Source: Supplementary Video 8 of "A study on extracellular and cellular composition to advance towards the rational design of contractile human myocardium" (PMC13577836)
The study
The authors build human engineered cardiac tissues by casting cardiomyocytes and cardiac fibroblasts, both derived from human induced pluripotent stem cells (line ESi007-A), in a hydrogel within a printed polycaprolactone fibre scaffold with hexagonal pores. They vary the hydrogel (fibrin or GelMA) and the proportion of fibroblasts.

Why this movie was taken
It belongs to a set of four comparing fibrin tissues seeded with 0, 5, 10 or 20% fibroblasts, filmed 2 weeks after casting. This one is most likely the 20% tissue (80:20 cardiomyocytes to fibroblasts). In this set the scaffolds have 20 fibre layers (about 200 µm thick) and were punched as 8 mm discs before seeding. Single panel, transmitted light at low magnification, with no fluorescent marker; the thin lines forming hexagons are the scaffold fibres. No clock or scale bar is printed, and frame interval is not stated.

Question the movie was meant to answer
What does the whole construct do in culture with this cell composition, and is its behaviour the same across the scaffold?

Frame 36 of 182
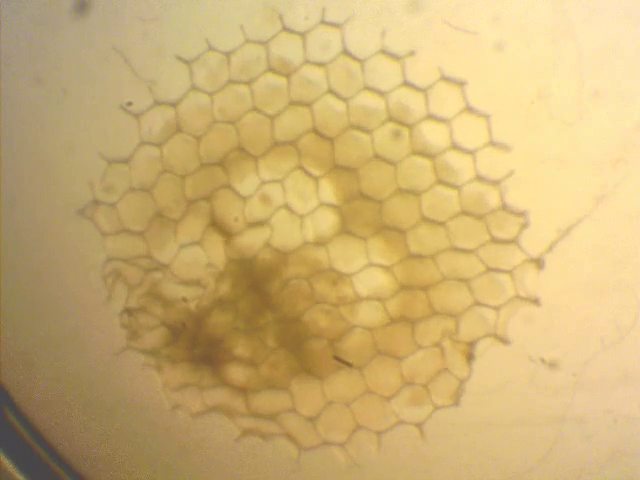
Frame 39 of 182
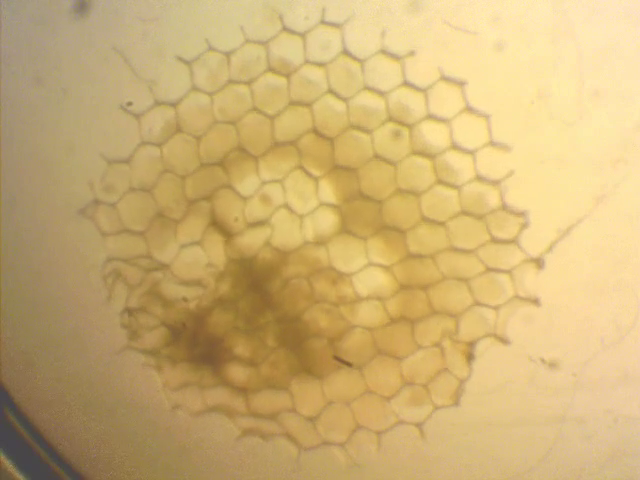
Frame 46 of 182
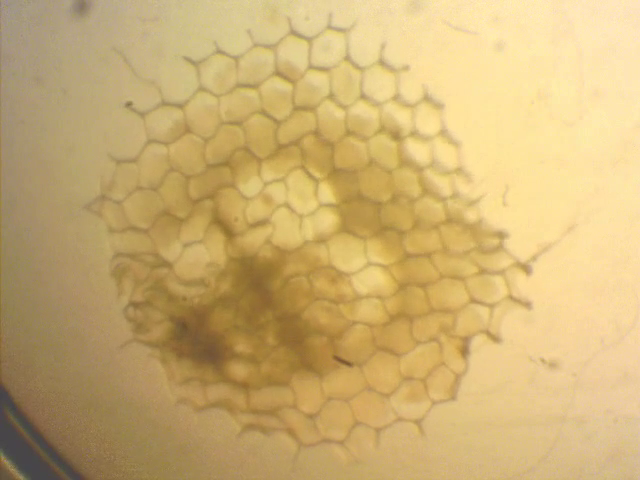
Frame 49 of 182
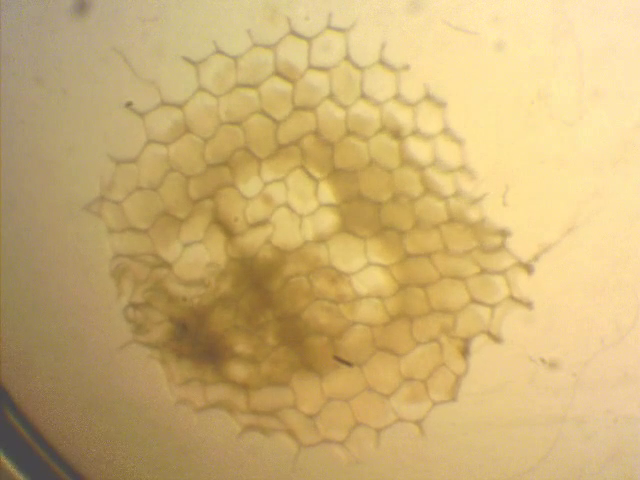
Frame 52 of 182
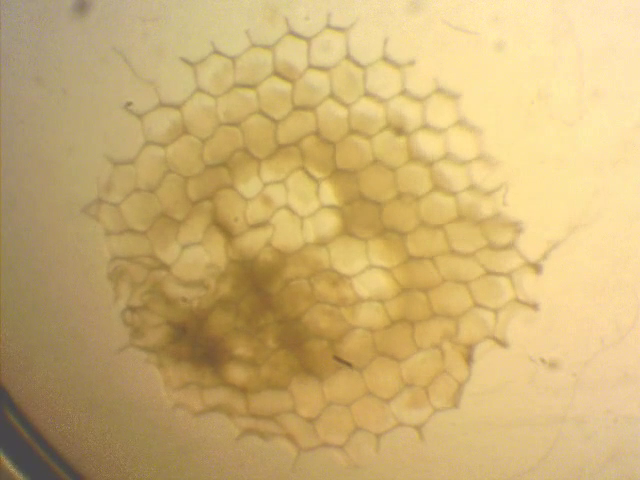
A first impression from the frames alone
Beating tissue ratchets itself round on the dish, one small clockwise turn per beat. Seen: rest positions differ before and after each of the last three beats. The top of the rim ends further clockwise and the strand-bearing side has moved down, while the rim near the dense masses hardly moves. Nothing turns during the rests, and background marks stay put. Notes put the steps at about 1, 1.4 and 1.6 degrees. Inference: a symmetric contraction and recoil cannot give net rotation, so the inward and outward paths must differ, or friction must differ between them. The stiff dense side could act as a pivot foot and the flank, which probably lifts each beat, as the moving foot. The turn would then be a mechanical readout of asymmetric contraction. The slight growth of the step could mean loosening adhesion, but three steps are too few to establish a trend.

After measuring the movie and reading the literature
Beating heart patch creeps round its dish
In the movie each of three heartbeats leaves a lab-grown heart patch, lying in its dish, turned by about 1.2 to 1.6 degrees, and three sister patches also keep turning in one direction from beat to beat; uneven contraction against the floor is the likely but untested cause.

What is missing comes first. No movie changes floor friction, tilt or contractility, so the cause is untested, and the source figures could not be opened. What follows separates what is seen from what is inferred.

Seen: a sheet of beating human heart muscle does not return to where it was. In three of three measurable beats it has turned clockwise, by 1.23, 1.47 and 1.60 degrees. Its size changes by under 0.1% per beat, and both halves give the same angle, so it is a rigid turn, not compaction. It does not turn during rests (0.005 degrees or less). Several marks the first reader trusted are dirt in the optics, but the well rim also stays still.

Within a beat little rotation appears early; roughly half to 60% has appeared by peak shortening and the rest comes in recoil, with the caution that the body is deforming then. The upper-right flank moves about four times as far as the bottom, returns by another path, and loses 18-27% of its edge sharpness in three of three beats. That fits lifting, though height was not measured.

Repeats: the 0% fibroblast clip turns clockwise in seven of seven clean intervals (0.49-1.10 degrees), the 5% clip in five of five (0.68-2.83), and the 10% clip anticlockwise in three of three (0.70-2.09), with dish stillness weakly controlled there. A thicker fibrin tissue slides about 19 px and does not keep turning. So four of five whole-construct movies keep one turning sense; there is one construct per condition.

Inferred: uneven contraction with different floor contact on the inward and outward strokes, in other words crawling, about 60%. Opposite senses argue against one common tilt, but a local slope (20%) or transient fluid thrust (15%) would leave similar pauses.

Against the first reader's details: the dense side turns with the rest, the pivot wanders, and in the 5% tissue it lies far from the darkest mass. Step size does not rise steadily in the 0% or 5% clips, so loosening adhesion is unsupported. No simple rule linked the defocused side to the turning sense.

The paper mentions visible motion and scaffold deformation, not turning, in the passages read. The nearest work opened, muscle walkers with legs of unequal length, uses the same principle by design. What is left is an accidental case in ordinary heart patches: modest, and chiefly a caution that motion analysis of loose patches should remove the net step.

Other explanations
1. Gravity creep on a local slope, each beat breaking static contact: about 20%. For: 3 constructs (mmc7, mmc8, mmc10) move right and clockwise, and mmc3 also slides right. Against: mmc9 goes left and down, anticlockwise, so one common stage tilt does not explain all. A local slope would leave the same rest pauses, so it is not excluded.
2. Transient fluid thrust or swirl during beats: about 15%. For: large folding in mmc8 and mmc9. Against: no motion at rest rules out a steady current only.
3. Plastic remodelling posing as rotation: about 1%. Against: scale change under 0.1% per beat, equal angle in both halves.
4. Camera or dish motion: about 1% for mmc10. Against: well rim still in mmc10 and mmc8. For mmc9 the control is weak: two right-edge patches stay within 1 px while the tissue moves 12-21 px, but they may be optics.
5. Tether by the right-hand strand, which moves with the tissue: about 3%.
Loosening adhesion (growing step): rises in mmc10 over 3 steps, but not steadily in mmc8 (0.68, 1.63, 1.15, 2.83, 1.73) or mmc7 (0.93, 0.78, 0.89, 0.49, 1.04, 0.85, 1.10). Unsupported.

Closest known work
Nearest opened: PMC9417571 (passages), optically stimulated muscle walkers. Same: muscle contraction gives net walking, leg-length asymmetry sets direction, bending alters foot contact and friction. Differs: designed legs and light-driven myotubes. Left as new: an undesigned, spontaneously beating human heart patch that turns by a small rigid step per beat.
PMC13704023 (passages): review of swimming, rotating and walking biohybrid actuators, including spontaneously beating cardiomyocyte ones; direction set by pillar asymmetry. Designed devices.
PMC10477847 (abstract only): limbless crawling needs broken friction symmetry; magnetic sheet, not living.
PMC13577836 (source, opened): same constructs, creep not found.
PMC12617023, PMC12446554 (abstract openings only): melt-electrowritten cardiac patches, no creep mentioned there.
The searches match titles and abstracts only, so a remark inside a paper would be missed.

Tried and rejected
Optics dirt as dish reference: rejected, well rim used. Growing step: not repeated in mmc7 or mmc8. Dense mass as fixed pivot: rejected as a rule (mmc8). Defocused side predicting turning sense: no simple rule. Fibroblast dose effect: one construct per composition, not testable. A check mmc7/mmc8 rests were partly contracted; replaced by a check (mmc8) and a check (mmc7, 7 intervals with scale within about 0.1%; the last two, 242->259 at +0.27 deg and 259->310 at +1.69 deg, excluded for scale errors over 2%). mmc9: top patches were hit by tissue; dish stillness not independently shown. mmc3 and mmc7: sampled patches unlike the comparison movie mostly stay within 1 px, though whether each lies on the dish is unproven; only the first nine were printed. An interval may hold more than one beat in mmc8 and mmc9. No clock, so no real-time speed. A check returned nothing.

